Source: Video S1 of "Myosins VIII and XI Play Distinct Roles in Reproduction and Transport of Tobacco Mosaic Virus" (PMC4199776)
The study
The authors overexpress headless tails of individual class VIII and class XI myosins in Nicotiana benthamiana leaves, a dominant negative approach meant to interfere with the matching motors, and test what this does to virus infection, viral proteins and the endoplasmic reticulum (ER).

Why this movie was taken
It belongs to a set examining the ER itself under different myosin tails, with free RFP as the control in a separate movie. Here the leaf transiently expresses the HA-tagged myosin XI-2 tail (not fluorescent), delivered by agroinfiltration. The plant is the transgenic line 16c, which stably expresses GFP:HDEL, an ER marker (green). Virus infection is not mentioned for this movie. Live confocal imaging of leaf epidermal cells; single panel, one channel. 20 frames, printed clock from 0.00 to 56.59 s, so about 3 s apart if evenly spaced. Scale bar 5 µm. Imaging was 1 or 2 days after agroinfiltration; the exact day is not stated for this movie.

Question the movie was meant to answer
What do the structure and movement of the ER look like over about a minute in cells expressing the myosin XI-2 tail?

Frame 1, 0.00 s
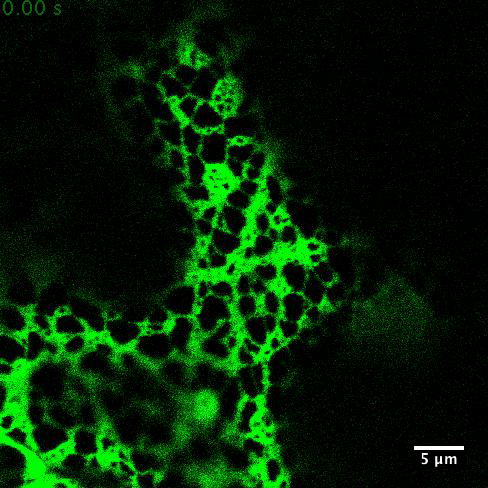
The cortical ER of a leaf epidermal cell lies in the thin layer of cytoplasm between plasma membrane and vacuole, as one continuous membrane system of tubules, three-way junctions and flattened cisternae. GFP:HDEL is retained in its lumen, so the signal maps ER space, not myosin or actin. In other work on plant cells, class XI myosins moving along actin drive much of ER streaming and remodelling, while some junctions stay anchored near the plasma membrane. The XI-2 tail has no motor head, so it probably competes for the native motor's partners or cargo, or pairs with it unproductively. The movie asks how the ER is arranged and how much it moves under that interference.

At the start, the ER is intact and connected: tubules enclose polygons mostly about 1–3 µm wide. Many junctions broaden into small cisternae, and two compact patches are pierced by submicron holes, resembling fenestrated sheets. Thicker tracts cross the mesh, perhaps bundled ER along actin cables. The hazy areas are probably ER leaving the focal plane as the cortex curves, so the empty flanks need not lack ER.

One frame cannot show movement, and without the control or a visible tail, the sheet-rich look cannot yet be attributed to XI-2 inhibition.

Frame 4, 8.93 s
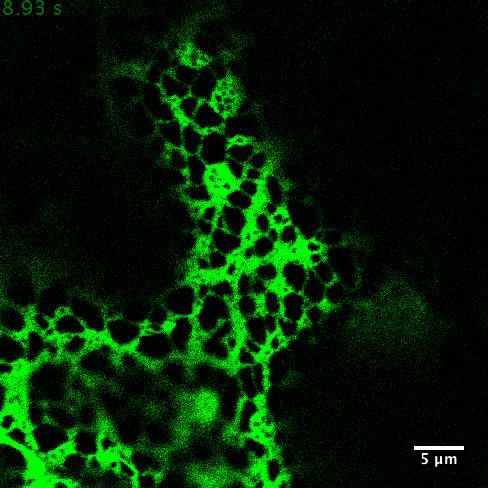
Over these 9 s the cortical ER holds its architecture: polygons, junctions and thick tracts can be matched one to one, and no tract or cisterna is carried along the cell. Movement is limited to slight bending of tubules and small changes in polygon outline, well under a micron. The fenestrated patches are just as steady. Their larger pores, about 0.3–0.6 µm across, stay in the same places, and the small shape differences between frames are no more than noise near the resolution limit would give. So the patches look like lasting perforated sheets or dense tubule knots, not membrane that is opening and closing holes.

In other work, compartments carried by class XI motors in this species move at roughly 0.6–3 µm per second (PMC4591342), enough to redraw much of such a mesh in this time. Little net actomyosin pulling, with junctions held at plasma membrane anchors, would explain the stability, and XI-2 tail interference fits. A naturally quiet cortical region would look the same. Evenly distributed GFP:HDEL also cannot reveal flow inside the lumen, so stable membranes need not mean still contents.

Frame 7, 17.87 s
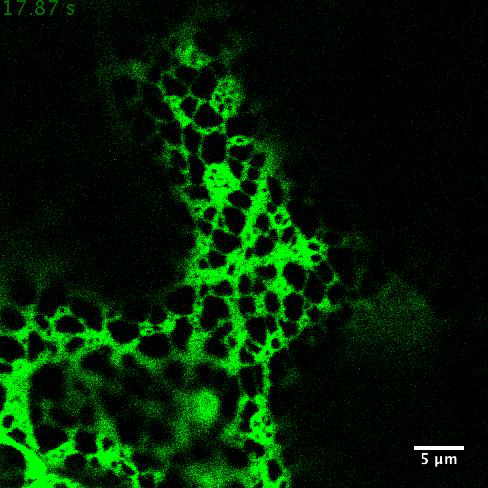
The cortical ER keeps its plan for a second 9 s, and the clearest remodelling is a small closure in the side strand that joins the mesh. There a ringed cisterna and a more solid one are linked by two fine tubules with a submicron gap between them. By 17.87 s that gap has narrowed to a slit, as the linking membrane thickens and the two tubules come together. The round hole inside the ringed cisterna was there from the start and remains.

Elsewhere polygons, junctions and thick tracts still match one to one. I see no new micron-long tubule, no junction sliding far along a tubule, and no cisterna travelling. Both fenestrated patches keep their pores in place.

Two neighbouring tubules can zip together, or a small sheet can spread between them, through membrane tension and lateral flow, perhaps with ER-shaping proteins such as reticulons at the curved edges. Neither needs transport along actin. Large-scale stillness with a little local fluidity therefore suits weak myosin XI pulling, but does not prove it, and residual motor activity could contribute.

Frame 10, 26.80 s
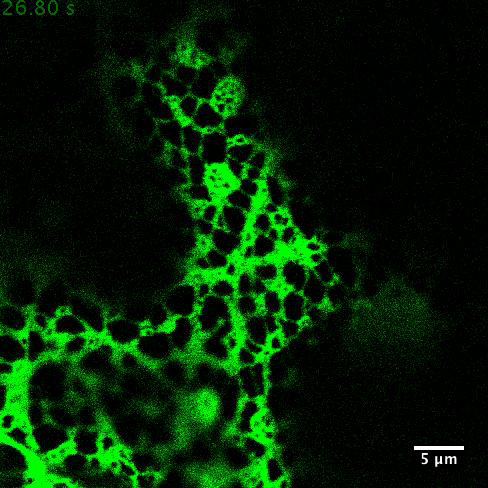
The cortical ER still keeps its overall plan at about 27 s, and its remodelling continues in the side strand. The slit between the two small cisternae there fills by about 21 s and stays mostly filled, so the linking tubules now look like one continuous bridge of membrane. Farther out along the same strand, an opening roughly a micron wide is becoming hazier, perhaps as membrane spreads across it or moves into focus.

Between two polygons beside a thick tract, a roughly micron-long tubule now seems to end in a small swelling just short of the tract. This is not yet a broken junction. The tubule has had this swelling since the start, with only a thin, dim bridge carrying it to the tract, and the bridge is faint in this frame. The link is probably a tubule too fine to resolve well, so a dip in one frame may be noise or focus.

The small ringed cisterna on the outer side of the mesh keeps its two holes, and both fenestrated patches stay as they were. Sustained transport remains absent, which still fits XI-2 tail interference.

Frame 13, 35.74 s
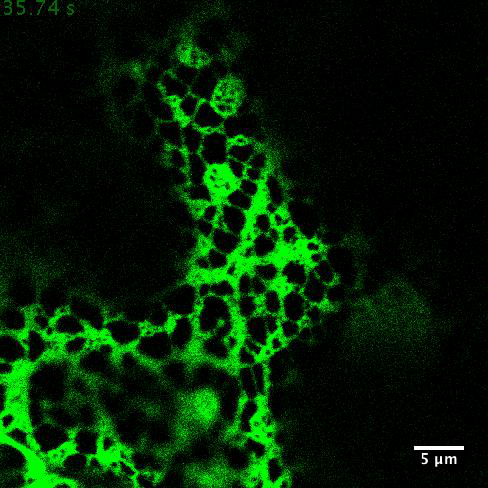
The cortical ER now loses an opening and reshapes a corner, again without carrying anything along. In the outer part of the side strand, the micron-wide opening that was becoming hazy fills further over these 9 s, probably as a small cisterna spreads across it. Near the broad cisterna on the outer side of the mesh, membrane cuts across the lower corner of a polygon, and the polygon's inner wall begins to bulge into it. Spreading of this kind could draw on membrane already held in neighbouring cisternae, so it needs no long-range delivery.

The tubule that stops just short of the thick tract has not moved. Its dim bridge was visible again at about 30–33 s and is weak at 35.74 s, when the swelling at the end is bright and round. A connection that comes and goes while the tip stays put is more likely a tubule near the detection limit than one breaking and rejoining, though I cannot exclude brief detachments.

The fenestrated patches keep their pores, the thick tracts stay put, and the thin lengthwise tubule below the mesh persists, faint as before. Local membrane spreading without transport still fits weak myosin pulling under the XI-2 tail, though a quiet region would also do this.

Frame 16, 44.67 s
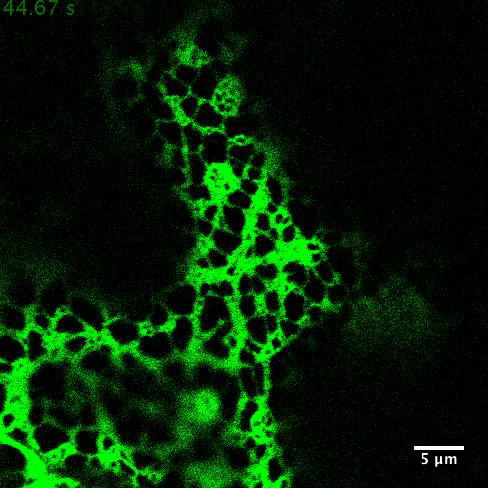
The cortical ER reaches its most active remodelling so far, dividing one opening and starting to divide another, while its larger framework stays anchored. In the strand leading away below the mesh, the lower edge of a fenestrated cisterna bulges into the opening beneath it and meets the far side by about 42 s, so one opening becomes two and remains so. The pores of this cisterna do not change. On the outer side of the mesh, near the broad cisterna, the bulge in a polygon's wall has drawn out by 44.67 s into a thin spur about a micron long, pointing across the open polygon. That is what a growing ER tubule looks like before it finds a partner.

In the side strand, the filling opening is closed from about 39 s, while the ringed cisterna nearer the mesh keeps its ring form.

The tubule beside the thick tract keeps its tip in the same place, with a dim bridge again hinting that it is attached.

Tubule growth can be driven by myosin on actin, so residual motor activity is likely enough, but membrane tension or another motor could also act. No tract or cisterna is transported, so weak myosin XI pulling under the XI-2 tail remains plausible.

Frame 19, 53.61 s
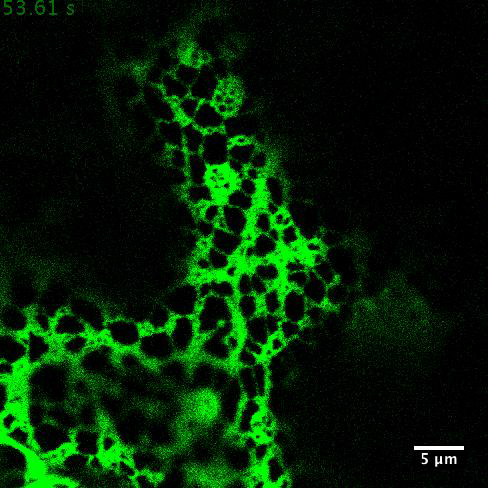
The cortical ER has gained a connection. Beside the broad cisterna on the outer side of the mesh, the spur seen at 44.67 s crosses its polygon by 47.65 s, and the tubule is still there at 53.61 s, dividing an opening about 2 µm wide. Because a wall bulge and then a micron-long spur came first, outgrowth followed by fusion explains it better than a tubule drifting into focus. The last micron took one 3 s step, so the tip advanced at about 0.4 µm per second or faster. Fusion in plants is probably carried out by RHD3-type GTPases (PMC3866526), not seen here. The smaller compartment then shrinks, and one of the two large holes at the outer edge of the broad cisterna narrows, so membrane is also spreading around the new junction.

The opening divided earlier below the mesh stays divided. The tubule beside the thick tract still ends in a swelling, distinct again now, with its tip unmoved and its bridge dim.

Local remodelling therefore reaches micron-scale tubules. Residual myosin pulling could supply the force, as could the ends of growing microtubules, which move ER in Arabidopsis (PMC7606470). Thick tracts and fenestrated patches stay put, so sustained transport is what looks missing, still consistent with XI-2 tail interference.

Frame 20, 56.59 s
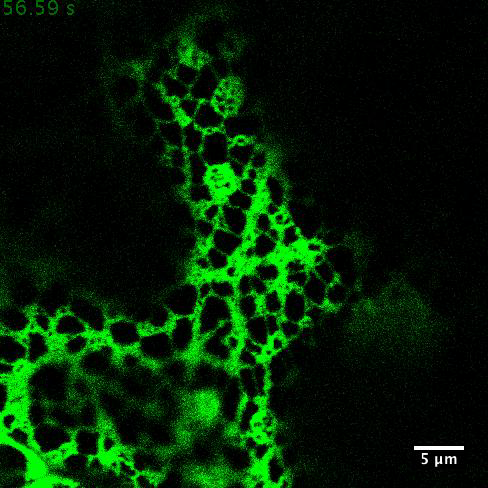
The cortical ER ends the minute on a largely fixed framework, with its new connections holding. In the last 3 s the tubule that divided the outer polygon is still complete, now seen in four successive frames, which favours a stable junction. The opening below the mesh is still divided too, though the membrane between its halves looks thinner. The central and upper fenestrated patches keep their pores where they were from the start.

The tubule beside the thick tract again shows its thin bridge to the tract, and its swelling merges into the shaft. Since a similar bridge was visible early in the movie, this is probably the same fine link showing again and not a new attachment.

Over about 57 s, then, the cells' ER shows closing of small gaps, division of two openings and growth of one micron-scale tubule, but no sustained transport of cisternae or tracts. The stable pores suggest that these sheets are held in shape, not simply left to fluctuate. That fits reduced myosin XI pulling under the XI-2 tail, with residual motor activity or membrane tension driving the local changes. One region cannot show that the tail is the cause, and its sheet-rich form needs comparison with control cells.

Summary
The cortical ER is one connected membrane system of tubules, junctions and small cisternae. In other plant work, class XI myosins drive much of its movement along actin while plasma membrane anchors hold some junctions. GFP:HDEL reports its lumen; the XI-2 tail, motors and actin are not visible.

From 0 to 57 s the ER kept its framework: most polygons, the thick tracts and two fenestrated patches stayed in place, the larger pores of those patches kept their positions, and no cisterna travelled. Remodelling was local. In the side strand a submicron gap between two cisternae filled by about 21 s, and a micron-wide opening filled between about 21 and 39 s, clearing partly later. By about 42 s an opening below the mesh was divided by membrane from a cisterna. On the outer side of the mesh a polygon wall bulged, sent out a spur about 1 µm long by 44.67 s, and by 47.65 s the spur had crossed the polygon and persisted. A tubule beside a thick tract ended in a swelling with only a dim bridge to the tract from the first frame; the bridge weakened and returned, so a detachment is not established. Membrane tension or residual motor pulling could drive these changes; focus shifts could mimic some.

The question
In this XI-2 tail-expressing leaf, the ER is a continuous polygonal network with thick tracts and many cisternae, some fenestrated. It is not static, but its movement is mostly submicron reshaping, with a few micron-scale changes and no sustained streaming.

The companion movies make a naturally quiet region a less complete explanation. About 78% of ER openings here could be matched after 9 s and 70% after 27 s, against about 26% and 13% in the free RFP control, where polygons are redrawn and bright tracts shift. The myosin XI-F tail movie resembles the control (33% and 20%), and the XI-K tail movie is also quiet (55% and 41%, probably lowered by its noisier signal). In tobacco, others also saw the XI-2 tail reduce ER remodelling, though without more persistent tubules or cisternae by their measure (PMC4033215). Reduced motor pulling is therefore the likely reading. Each condition is one movie of one region, so replicate cells are needed. Tails can also inhibit more than their matching motor, and flow inside the lumen cannot be seen.

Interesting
1. Two compact patches, roughly 3 µm across, keep both their position and their larger pores for the whole minute. They could be perforated sheets held by curvature proteins, or dense tubule knots held by anchors. I am confident of their persistence, but not of their fine structure. Super-resolution imaging with a membrane marker, plus reticulon and VAP27 markers, would test this.

2. One tubule grows across a polygon in an otherwise still network, advancing at about 0.4 µm per second or faster in its last step. It may be drawn by residual myosin or by growing microtubules. My confidence in the new connection is fairly high, because a spur preceded it, but the motor is a guess. Imaging with actin, microtubule and RHD3 markers, with latrunculin B or oryzalin, would separate the possibilities.

3. Small openings close or divide while tracts stay put. This could be sheets spreading from existing cisternae when pulling is weak. My confidence is moderate, because focus drift could fill some openings. Fast z-stacks comparing how often openings close and reopen in XI-2 tail and control leaves would test it.

